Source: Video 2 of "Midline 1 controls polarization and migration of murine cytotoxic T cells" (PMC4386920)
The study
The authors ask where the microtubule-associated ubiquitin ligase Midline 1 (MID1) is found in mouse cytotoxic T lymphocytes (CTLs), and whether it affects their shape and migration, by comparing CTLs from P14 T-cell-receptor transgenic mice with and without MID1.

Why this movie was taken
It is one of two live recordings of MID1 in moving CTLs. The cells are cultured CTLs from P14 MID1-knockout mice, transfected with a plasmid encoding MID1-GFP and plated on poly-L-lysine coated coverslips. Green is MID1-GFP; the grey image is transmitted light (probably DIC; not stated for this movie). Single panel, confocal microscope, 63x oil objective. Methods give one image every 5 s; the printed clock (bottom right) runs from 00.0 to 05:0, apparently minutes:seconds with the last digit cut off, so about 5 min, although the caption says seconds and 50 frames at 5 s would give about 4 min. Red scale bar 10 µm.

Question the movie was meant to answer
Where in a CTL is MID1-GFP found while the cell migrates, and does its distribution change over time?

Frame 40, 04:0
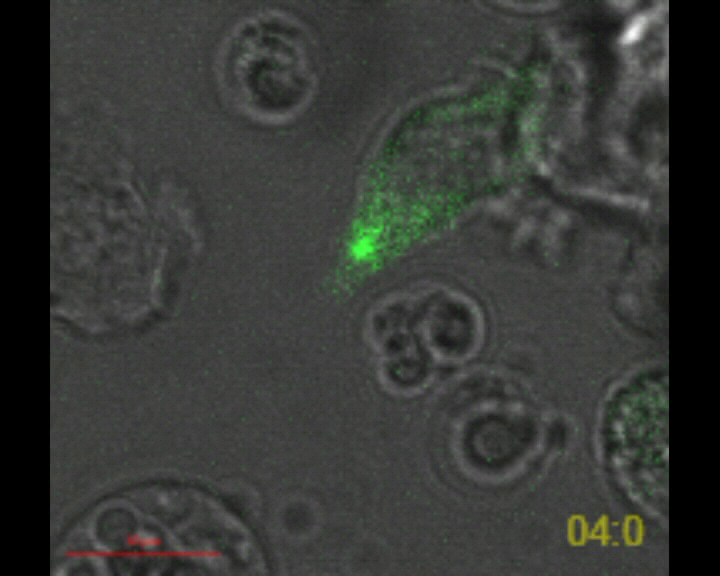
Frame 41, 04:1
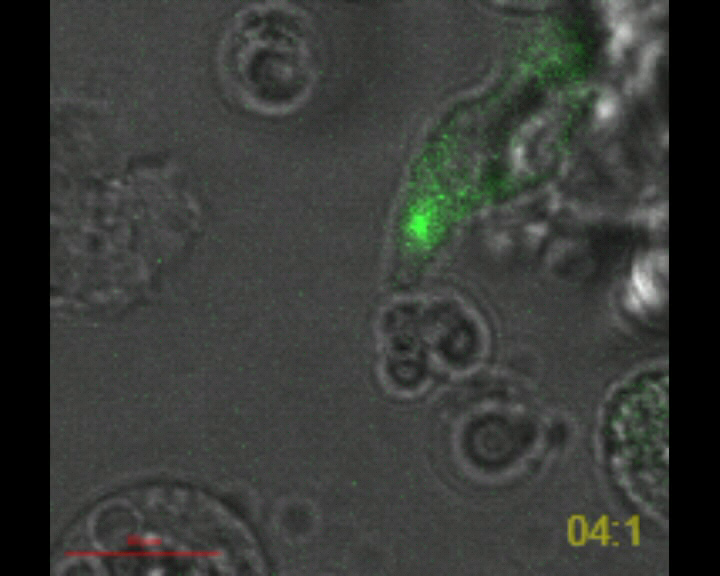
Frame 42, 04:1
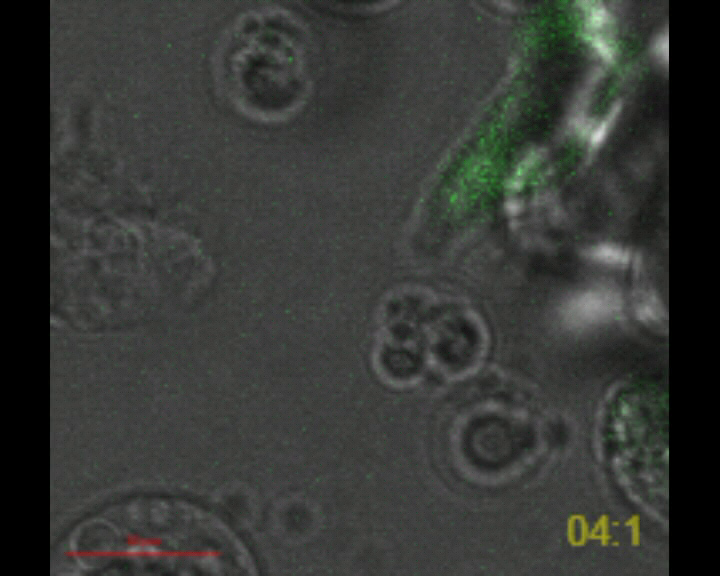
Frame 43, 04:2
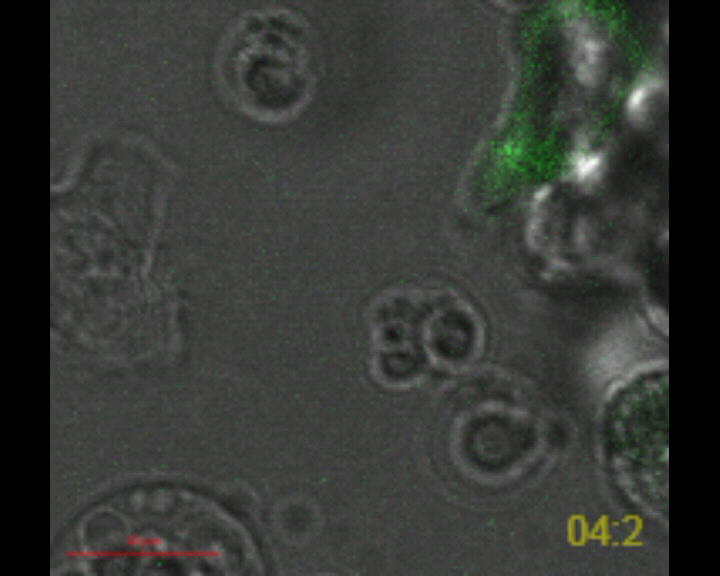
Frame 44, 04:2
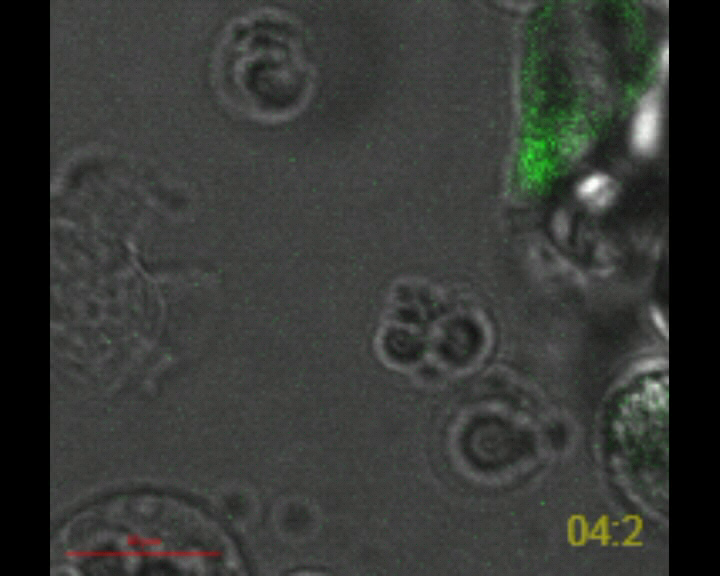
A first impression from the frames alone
The CTL's rear speeds up several-fold once it meets the unlabelled cells. Seen: from frame 19 to 37 the MID1-rich rear has a net displacement of roughly 7 to 8 µm in about 112 s (near 4 µm/min). From frame 40 to 46 it moves roughly 19 µm in about 38 s (near 30 µm/min) while the dying cells behind hardly move. These are estimates by eye from the contact sheets using the 10 µm bar. Inference: contact could give the CTL a better surface for traction, release rear adhesion to poly-L-lysine, trigger rear contraction, or let the neighbours tow it. A CTL stopping to form a killing synapse would be expected to slow, so this looks more like migration guided by, or carried by, other cells.

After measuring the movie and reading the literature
Killer T cell lurches; role of contact unclear
One killer T cell does move about eight times faster some 13-19 seconds after touching a group of neighbours, but only 1 of the 3 new front contacts that could be checked in two movies was followed by a lurch, and it may simply be ordinary stop-and-go crawling, because no cell could be followed completely free of others.

What cannot be said comes first. Whether contact causes the speed-up is untested: this is one event in one cell, and I could not measure a fully isolated CTL. My attempt to track unlabelled cells in Video 1 failed because they merged with neighbours. In 3 of 3 clear bursts, from two cells, a live neighbour touched the cell at the start.

The speed-up is real. The MID1-rich rear moves at 3.9 µm/min over frames 19-37 and 31.9 µm/min over frames 40-46, while a dead cell nearby stays put. The body travels too, at about 36-38 µm/min, though the field edge cuts the cell. The jump comes 13-19 s after contact, judged by eye.

Three facts weaken the link to contact. The slow baseline left out a burst of 46 µm/min at frames 8-10 in the same cell. Front contact was followed by a burst in only 1 of 3 cases; the dead trimer and a round cell in Video 1 gave none. In Video 1 the one clear burst, 30-38 µm/min, comes as the cell leaves a neighbour with its front in open space. Against me: those two silent contacts were not with motile live cells, for which the count is 1 of 1, and the Video 1 cell's rear was still on or near its neighbour until about frames 32-34.

At frames 40-42 the cell moves about 13 degrees from its own axis, as a self-propelled cell would. Junction features do not travel with it at frames 43-45, but frames 40-42, the fastest, could not be matched. Towing is therefore weakened, not excluded.

Frames 8-10 differ: motion is about 77 degrees off the cell's axis while it is joined to a neighbour's trailing process. A pull is possible, but the two had separated by frame 10, within the fastest step, and the cell also changed shape.

The paper reports MID1 in the uropod and mean speeds near 8 and 4.5 µm/min; text and Figures 1-3 say nothing of bursts or contact. Intermittent T-cell movement is known, and NK cells speed up near bystander cells. Ordinary stop-and-go crawling is the likeliest reading, at about 45%. Deciding needs a wider field, labelled neighbours, and many contacts and isolated cells scored.

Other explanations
1. Contact-triggered speed-up (traction or local cue): about 25%. For: follows contact with a live neighbour by 13-19 s, 1 of 1. Against: 2 of 3 front contacts without burst; in Video 1 the cell is slow (4-8 µm/min) with its rear against a neighbour, frames 23-26, and 2-9 µm/min over most of 41-47 beside the round cell.
2. Towing or carrying by neighbours: about 20%. For: close contact, and a possible pull at 8-10. Against: the better-matched junction features (0.75-0.94) go down at step 43-44 and about 20 px up at 44-45 while the CTL rear advances past them, so no rigid group motion there. Untested at 40-42: matches mostly below 0.7, and the front leaves the field.
3. Rear release or contraction alone: about 8%. Against: centroid and mask move with the rear.
4. Drift or splice: under 2%.
5. Killing: untested, no target label.
Frames 8-10, separate event: pull by a neighbour's trailing process about 50%. For: joined edges rise together 8-9, motion about 77 degrees off the cell's axis, lamella pointing down. Against: from 9 to 10 the process recoils farther than the CTL moves, so they had let go during the fastest step; mask overlap is 0.70-0.77, so the cell also changed shape; own movement is not excluded.

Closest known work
Nearest: PMC5747518 (opened by passages): T cells pause spontaneously with calcium signals, also without extrinsic cell contact; 5.9 versus 10.0 µm/min. Same: stop-and-go set within the cell. Differs: human cells, channels or lymph node. What is left as new here is one association in one cell.
PMC5647329 (opened by passages): CD8 T cells in inflamed lung switch between confined slow and straight fast movement; ROCK needed for speed. Differs: tissue and time scale.
PMC5347013 (opened by passages): human NK cells move faster near bystander cells through H2O2; faster approach and leaving, no change in touching time. Closest to the first reader's reading; differs in cell type and in being population data.
PMC7669268 (abstract and one passage): CTL swarming by chemokines; long-range.
PMC2965768 (opened by passages): uropods of HIV-infected T cells make contacts with other T cells; passages read report no pulling.
PMC2276041 (opened by passages): uropod rich in adhesion receptors.

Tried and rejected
Isolated-cell test: texture segmentation of two unlabelled CTLs in Video 1 jumped between merged objects (false steps of 80-217 µm/min), and the gap measurement at 28-38 was spoiled by merging; neither is used. Tip tracking fails at frames 7-17. Phase correlation on the upper dead cell fails at 6-12 and one resident-cell step gives a false 16 px shift; isolated debris used instead. Neighbour matching at 36-42 mostly too poor. Video 1 tracking is unreliable when green leaves focus (about 14-22), including apparent 27-40 µm/min windows, and the hot spot jumps at about 36-42. My first report said contact is not needed; that is withdrawn, because 3 of 3 bursts have some live-cell contact.

